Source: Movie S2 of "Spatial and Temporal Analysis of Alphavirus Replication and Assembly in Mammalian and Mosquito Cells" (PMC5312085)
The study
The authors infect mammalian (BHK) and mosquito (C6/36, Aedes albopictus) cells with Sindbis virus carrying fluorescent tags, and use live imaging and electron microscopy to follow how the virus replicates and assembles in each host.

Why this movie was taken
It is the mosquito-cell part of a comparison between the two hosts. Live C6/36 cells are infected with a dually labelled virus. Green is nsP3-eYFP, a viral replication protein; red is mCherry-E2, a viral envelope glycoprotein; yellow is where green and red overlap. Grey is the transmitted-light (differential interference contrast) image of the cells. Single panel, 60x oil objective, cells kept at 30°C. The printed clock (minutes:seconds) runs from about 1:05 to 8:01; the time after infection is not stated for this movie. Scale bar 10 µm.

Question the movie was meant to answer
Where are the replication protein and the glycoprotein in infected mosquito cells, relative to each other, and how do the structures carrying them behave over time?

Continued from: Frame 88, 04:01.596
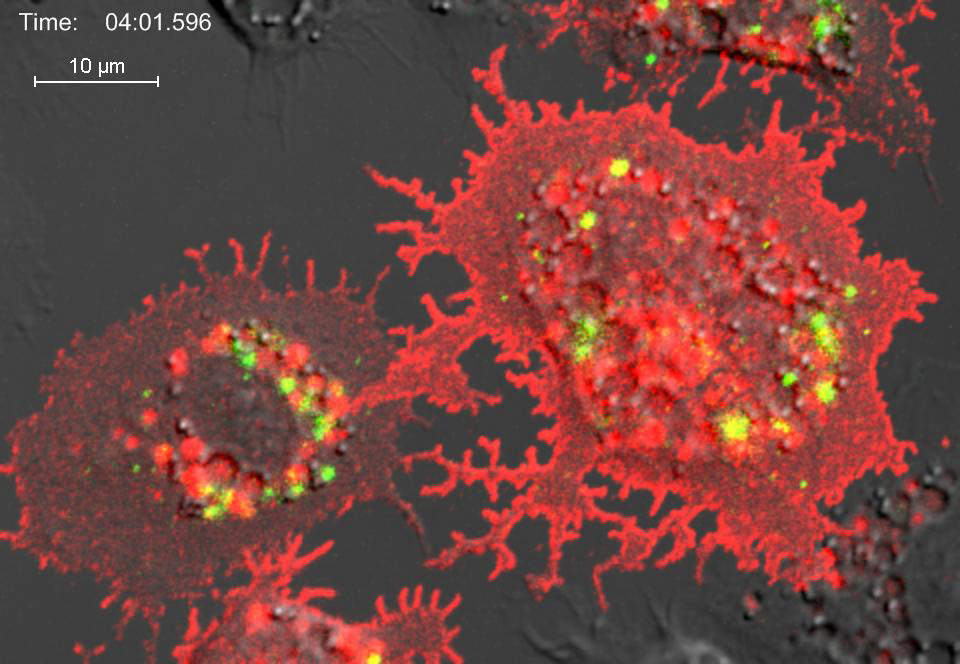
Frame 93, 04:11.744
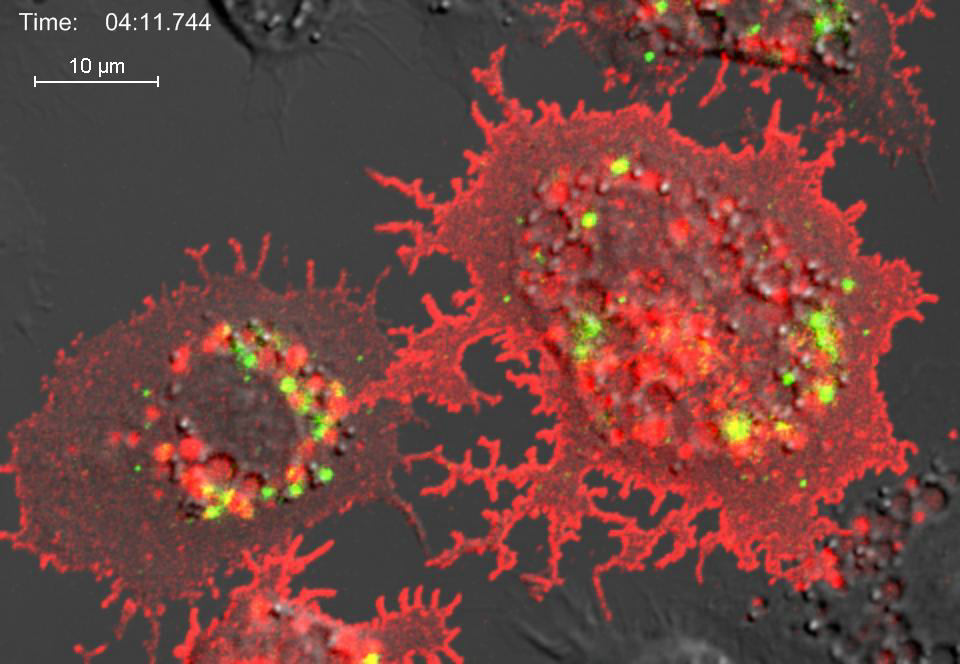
The infected cells keep their layout, while the optical plane probably hovers near the attached membrane for about six seconds and then lifts away from it. In the central cell, E2 stays bright across the margin until about 4:08. It then dims there and in the speckle over the nucleus, while the branches keep their places and vacuole edges sharpen.

The retreat tests my caution about shared compartments. The upper nuclear nsP3 focus beside the nucleus loses most of its E2 overlap and turns compact again without moving, so that overlap was probably E2 membrane or carriers at another depth. The large nsP3 cluster keeps much of its overlap, so some E2 lies closer to it, though a shared membrane is still unproven.

Fine E2/nsP3 puncta persist in the central patch, now with clearer gaps around the vacuoles. A small nsP3-bearing spot above the patch dims near the attached side and stands out again at the end in the place it held before. A resident carrier going out of and back into focus explains this better than a new arrival. The tiny spot in the lower margin remains fixed.

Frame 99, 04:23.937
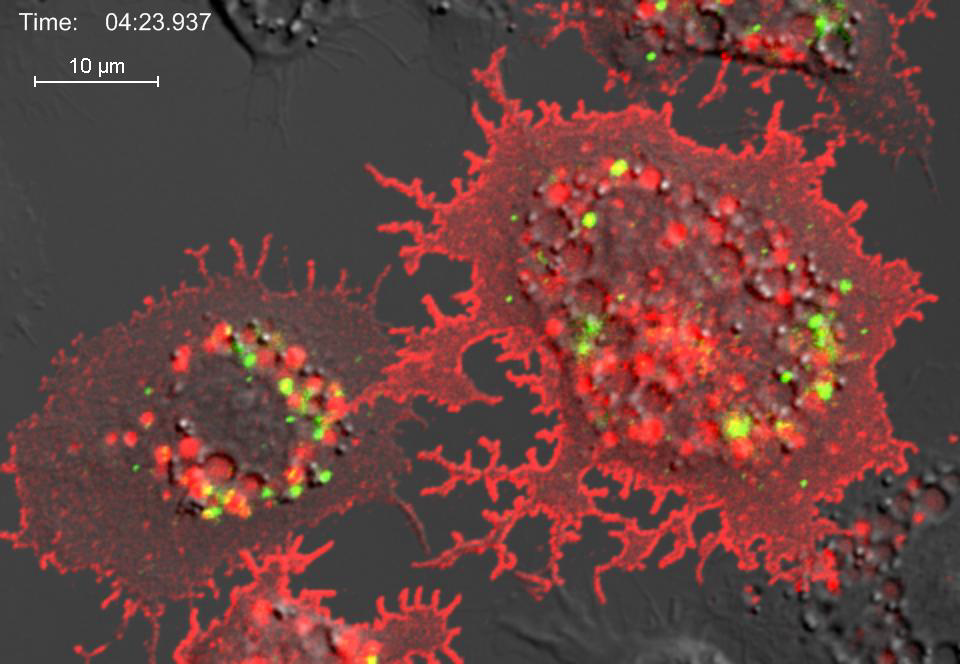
Two E2 compartments in the central cell come into contact during these 12 s. A smaller E2 body lying about 2 µm from the E2 body over the nuclear region closes to roughly 1.3 µm, centre to centre, by about 4:20, so that the two outlines touch. In C6/36 cells, endocytosed E2 vesicles are reported to fuse with larger ones, and this could be a first step, but here the two lobes stay distinct.

Otherwise the layout holds. The optical plane probably keeps lifting away from the attached membrane, as E2 dims modestly across the margins while E2 bodies in both cells turn crisp. The nsP3 compartments lose their fuzzy skirts, and the large cluster loses part of its E2 overlap, leaving its E2 partner at its lower edge. I gave too much weight to that overlap last time: much of it depended on depth too, although the close contact persists.

The small spot above the central patch lasts the whole interval, carrying both labels and barely moving, which suggests a tethered or docked carrier. At the lower edge, the E2-coated fan sends a thin arm toward the adjacent branch.

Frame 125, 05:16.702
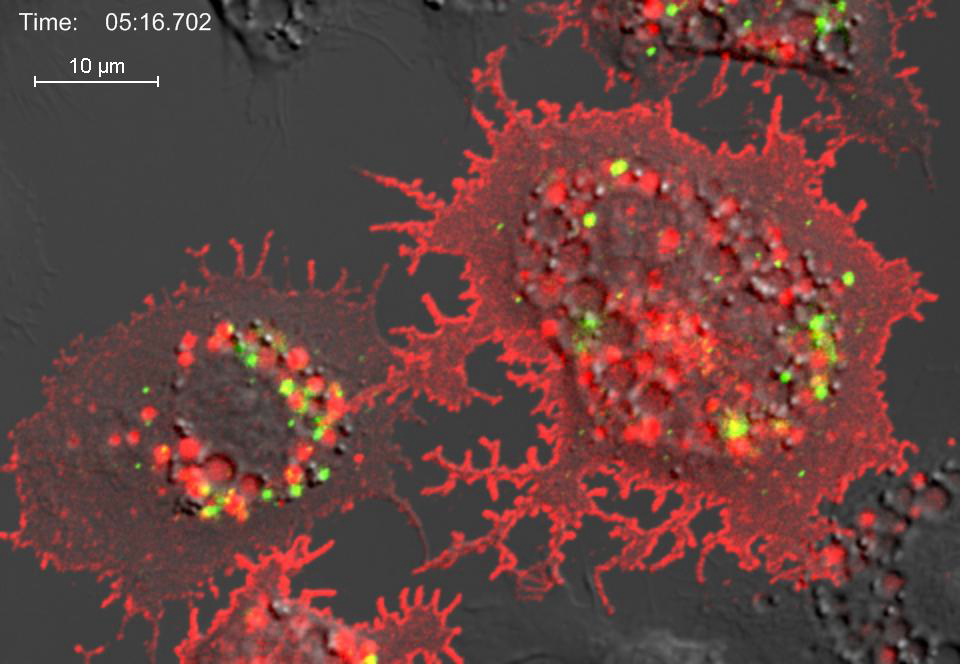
The infected cells use these 53 s for slow creeping of individual compartments, with E2 on the margins changing little, so these small displacements are less likely to come from a change of depth. In the central cell, the E2 body over the nuclear region keeps its smaller E2 partner as it drifts about 0.7 µm toward the cell centre. The shared movement favours real docking over chance overlap. The nsP3 focus at the outer edge of the ring shifts 0.7 µm, partly outward. The large nsP3 cluster and its E2 partner stay paired, and the two upper nuclear foci do not move.

Small nsP3 carriers are livelier. The one at the upper-left margin goes 1.7 µm inward along the ring in about 14 s, then turns back outward by a similar distance. I called the tiny spot in the lower margin fixed, but it shifts inward by about 0.8 µm, so a firmly anchored site is unlikely. The dual-labelled spot above the central patch keeps its place.

At the lower edge, thin E2-coated threads now bridge two branches into a loop, where the unlabelled neighbour's margin spreads against them.

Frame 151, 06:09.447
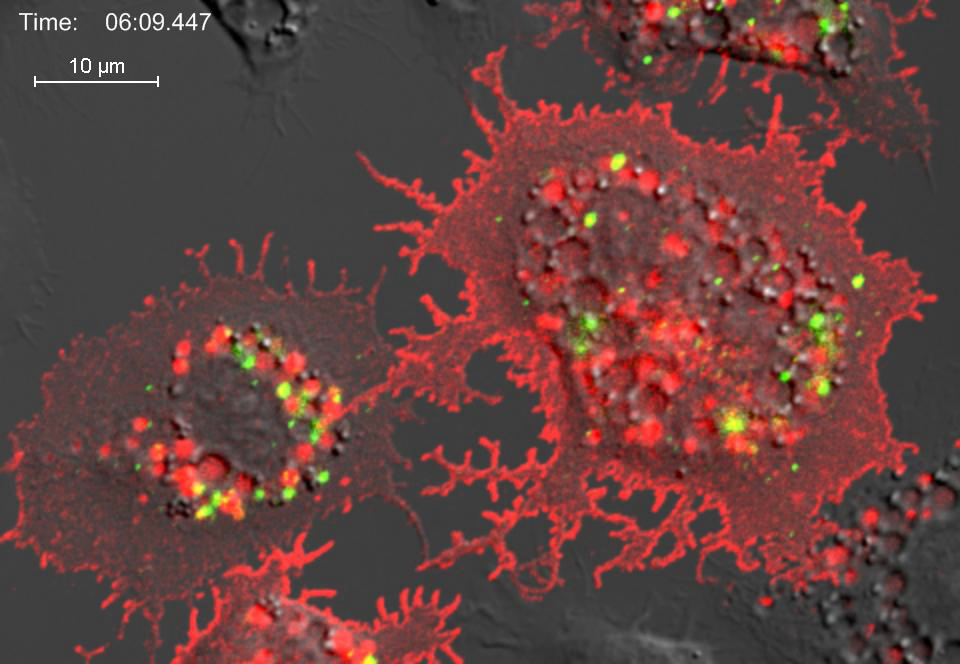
The infected cells continue their slow internal creep, and individual compartments take separate paths. In the central cell, the nsP3 focus at the outer edge of the ring moves another 0.8 µm or so outward and now sits in the E2-coated margin, while the tiny nsP3 spot in the lower margin again moves inward by about 0.7 µm. Opposite headings argue against whole-cell movement; cytoskeletal flow or weak, intermittent motor pulling could explain it. The docked pair of E2 bodies over the nuclear region advances about 0.5 µm and turns by some 80° as one two-lobed unit, so the two are probably attached, without having merged.

The large nsP3 cluster barely moves and keeps its E2 contact, and the dual-labelled spot stays near its place. In the left-hand cell, the whole perinuclear ring starts to shift away from the central cell, by roughly 0.3–0.6 µm.

The central cell's edge also remodels. The lower E2-coated branch that had grown out retracts by roughly 2 µm, the looped region beside the unlabelled neighbour rounds up, and a long upper process swings by over 1 µm. This is probably actin-based protrusion dynamics, with no evidence linking it to virus release.

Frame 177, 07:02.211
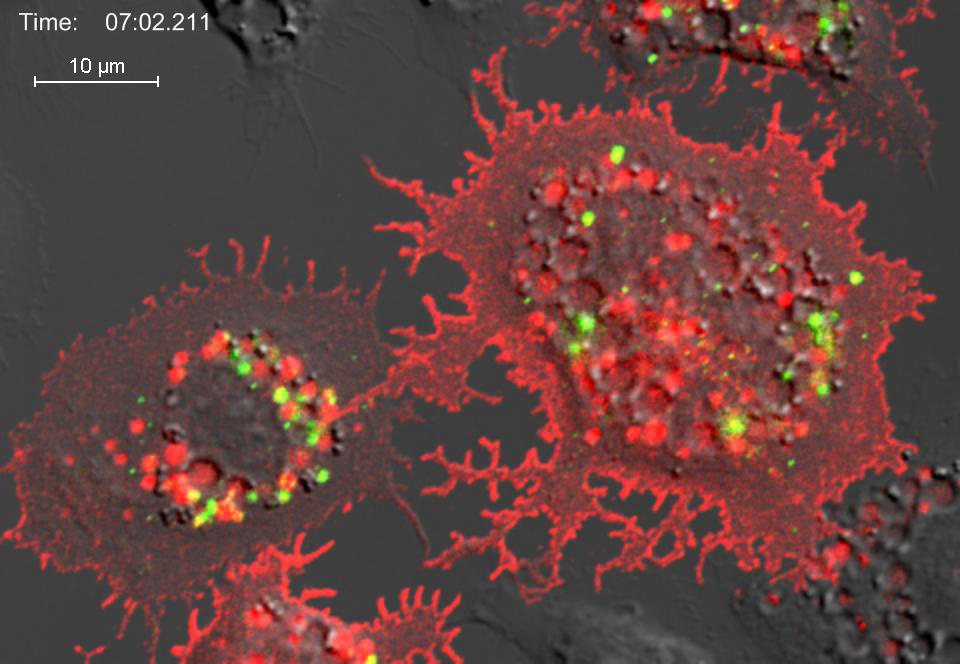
The left-hand infected cell goes on moving its whole perinuclear ring as a loose group. E2 vesicles, nsP3 foci and nearby vacuoles shift steadily through the interval by roughly 0.4–1.0 µm, away from the central cell, while the cell margin and its filopodia stay put. nsP3 and E2 compartments largely keep their neighbours, and the far flank moves most. Nuclear movement or cytoskeletal pulling on the whole perinuclear zone fits better than motors hauling each vesicle separately, so adjacent compartments can travel together without sharing a membrane.

In the central cell, the outer nsP3 focus stops and even slips slightly back, so its outward drift is not persistent. The tiny spot in the lower margin still creeps inward, by about 0.4 µm. The docked pair of E2 bodies over the nuclear region almost stalls but keeps turning, by about 30°, and stays two-lobed. One upper nuclear nsP3 focus edges outward by about 0.5 µm, while the large nsP3 cluster holds its place. Near the end, E2 haze thins over the central patch and fine puncta separate, probably another small focus change rather than dispersal.

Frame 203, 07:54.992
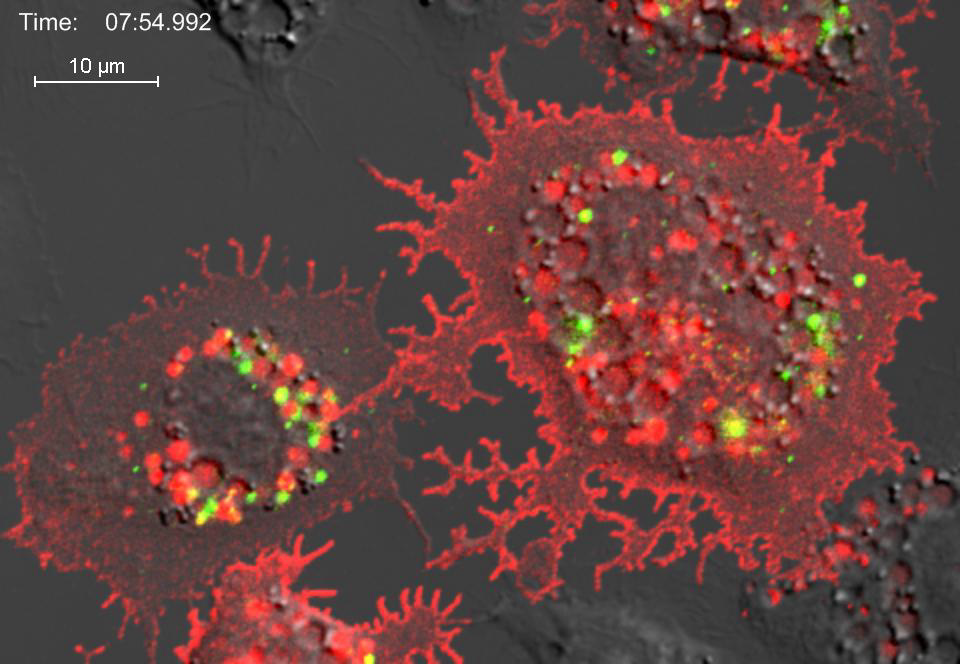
The left-hand infected cell lets its perinuclear ring ease back. After about 7:14 to 7:28 most of the ring returns by a few tenths of a micrometre toward the central cell, so the zone rocks slowly rather than drifting away. On the flank facing away from the central cell, a few E2 bodies go further, moving roughly 1 µm toward the ring. Slow motor-driven or cytoskeletal gathering toward the nucleus is plausible for these.

In the central cell, the outer nsP3 focus edges outward again by about 0.4 µm, so its movement is stop-start, and the tiny marginal nsP3 spot creeps inward by about 0.3 µm. The large nsP3 cluster stays in place and rounder. The small E2 body that left it much earlier still sits beside it, about 2.7 µm from its centre. The docked pair over the nuclear region remains two-lobed, so no full fusion is seen.

At the lower edge, the looped region fills into a small E2-coated sheet from about 7:20, over or against the unlabelled neighbour's margin. This is probably actin-based membrane spreading or a ruffle, carrying E2 already in the surface membrane; it doesn't show virus release.

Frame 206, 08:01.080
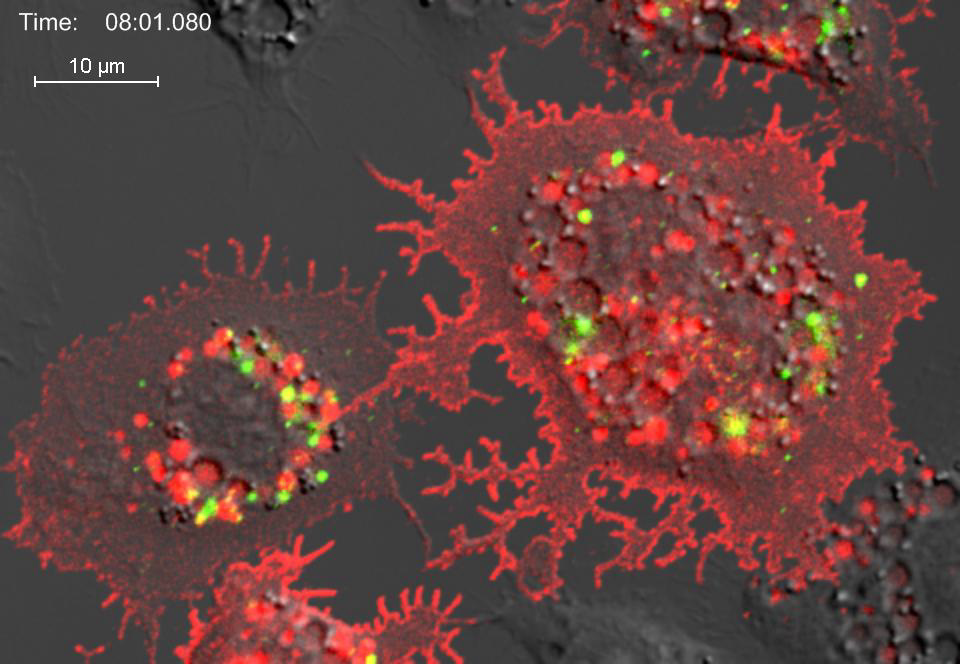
The infected cells change little over these last six seconds, so the movie ends with most viral compartments close to where they were. In the central cell, the large nsP3 cluster, the two upper nuclear foci and the outer focus hold their places. The tiny marginal nsP3 spot barely moves, in keeping with its slow creep. Between these, the fine E2/nsP3 puncta of the central patch change pattern every couple of seconds, too fast to trace, and some of that is probably depth.

In the left-hand cell, one nsP3 focus in the ring's flank facing the central cell shifts outward by about 0.6 µm, against neighbouring E2 bodies, while the next focus stays put. Brief, local pulling or jostling fits this.

Over seven minutes, nsP3 foci and E2 bodies stay close neighbours with partial, depth-dependent overlap, while E2 alone coats the surface broadly. That is compatible with replication on E2-containing vacuoles, as reported for C6/36 cells, without proving it. Some contacts last, and one new pairing of E2 bodies formed, but no frame shows virus budding or release.

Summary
These Aedes cells produce Sindbis replication and structural proteins side by side. At 1:05, E2 coats the surface and fills or lines perinuclear vesicles, while nsP3 forms compact foci among them. In C6/36 cells, replication complexes are reported on the outer membrane of large E2-containing vacuoles, with virus budding inside [PMC8399458]. This layout is compatible with that, but degradative compartments and nsP3–Rasputin granules [PMC4573678] remain possible.

The layout persists to 8:01. The large nsP3 cluster in the central cell stays against its E2 partner throughout. Most large compartments creep. One E2 body over the nucleus drifted nearly 2 µm by 2:01 and slipped back. At about 4:20 a smaller E2 body reached it, and the pair then turned as one two-lobed unit to the end. Small nsP3 carriers are more mobile: one jumped about 1.5 µm in 2 s near 3:07. From about 5:16 to 7:20 the left-hand cell's perinuclear ring shifted together by up to about 1 µm, then eased back.

Synchronous rises and falls in surface E2 (for example 1:33–2:01 and 3:49–4:11) probably reflect focus changes. Meanwhile an unlabelled neighbour spread toward the central cell's lower branches, which fanned out from 3:45, looped by 5:00 and filled into a sheet by 7:54.

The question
The movie answers this partly. It is clear on general location: nsP3 lies mainly in perinuclear foci, and E2 lies in neighbouring vesicles and across the surface (1:05, 2:54, 8:01). In the central cell's deeper views (1:39–3:37), nsP3 foci lie typically 0.5–1.0 µm from the nearest E2 body, against 1.6–1.9 µm for shuffled positions. The left-hand cell shows this less consistently. E2 signal lies over about half the central cell's nsP3 area at 2:54 but nearly all of it at 4:01, so overlap depends on depth and shared membranes are unproven.

It is reasonably clear that most large compartments are long-lived, slow and keep their neighbours (2:54, 5:16, 8:01), whereas contacts can form or break and small carriers are restless. It does not show where the carriers go, whether foci copy RNA, whether vesicles contain virions, or any budding or release. The companion BHK movie (Movie S1) shows nsP3 scattered in many vesicles through the cytoplasm, unlike the perinuclear grouping here, but one movie per host is a weak comparison.

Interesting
1. The lower-right cell contains E2 vesicles but no detectable nsP3 and little surface E2 (1:05–8:01). It resembles the persistently infected C6/36 cells of companion Movie S7, which hold E2 in vacuoles but not at the surface. It may instead have taken up E2 from neighbours. The pattern is clear; the cause is a guess. Co-culture infected with marked uninfected cells, then stain for viral RNA and lysosomes.

2. Two E2 bodies dock at about 4:20 and turn together without merging by 8:01. I'm fairly confident of the attachment. It may be an early step of the vesicle fusion reported for these cells, where many E2 bodies are acidic (Movie S5). Test with LysoTracker, a membrane dye and confocal stacks over a longer time.

3. The central cell's E2-coated branches fan, loop and spread where an unlabelled neighbour meets them (3:45–7:54). The timing and contact are fairly certain; that contact causes it, or helps virus spread, is a guess. Infected cells are known to contact uninfected ones through long extensions [PMC8399458]. Compare uninfected pairs, and label actin while imaging capsid and E2.

4. Small nsP3 foci differ in motion: a fast step near 3:07, and opposite slow drifts in the margin (5:16–6:09). I'm confident of the displacement, but not of membrane attachment or motor use. Test with double-stranded RNA and Rasputin staining, and microtubule or actin inhibitors.

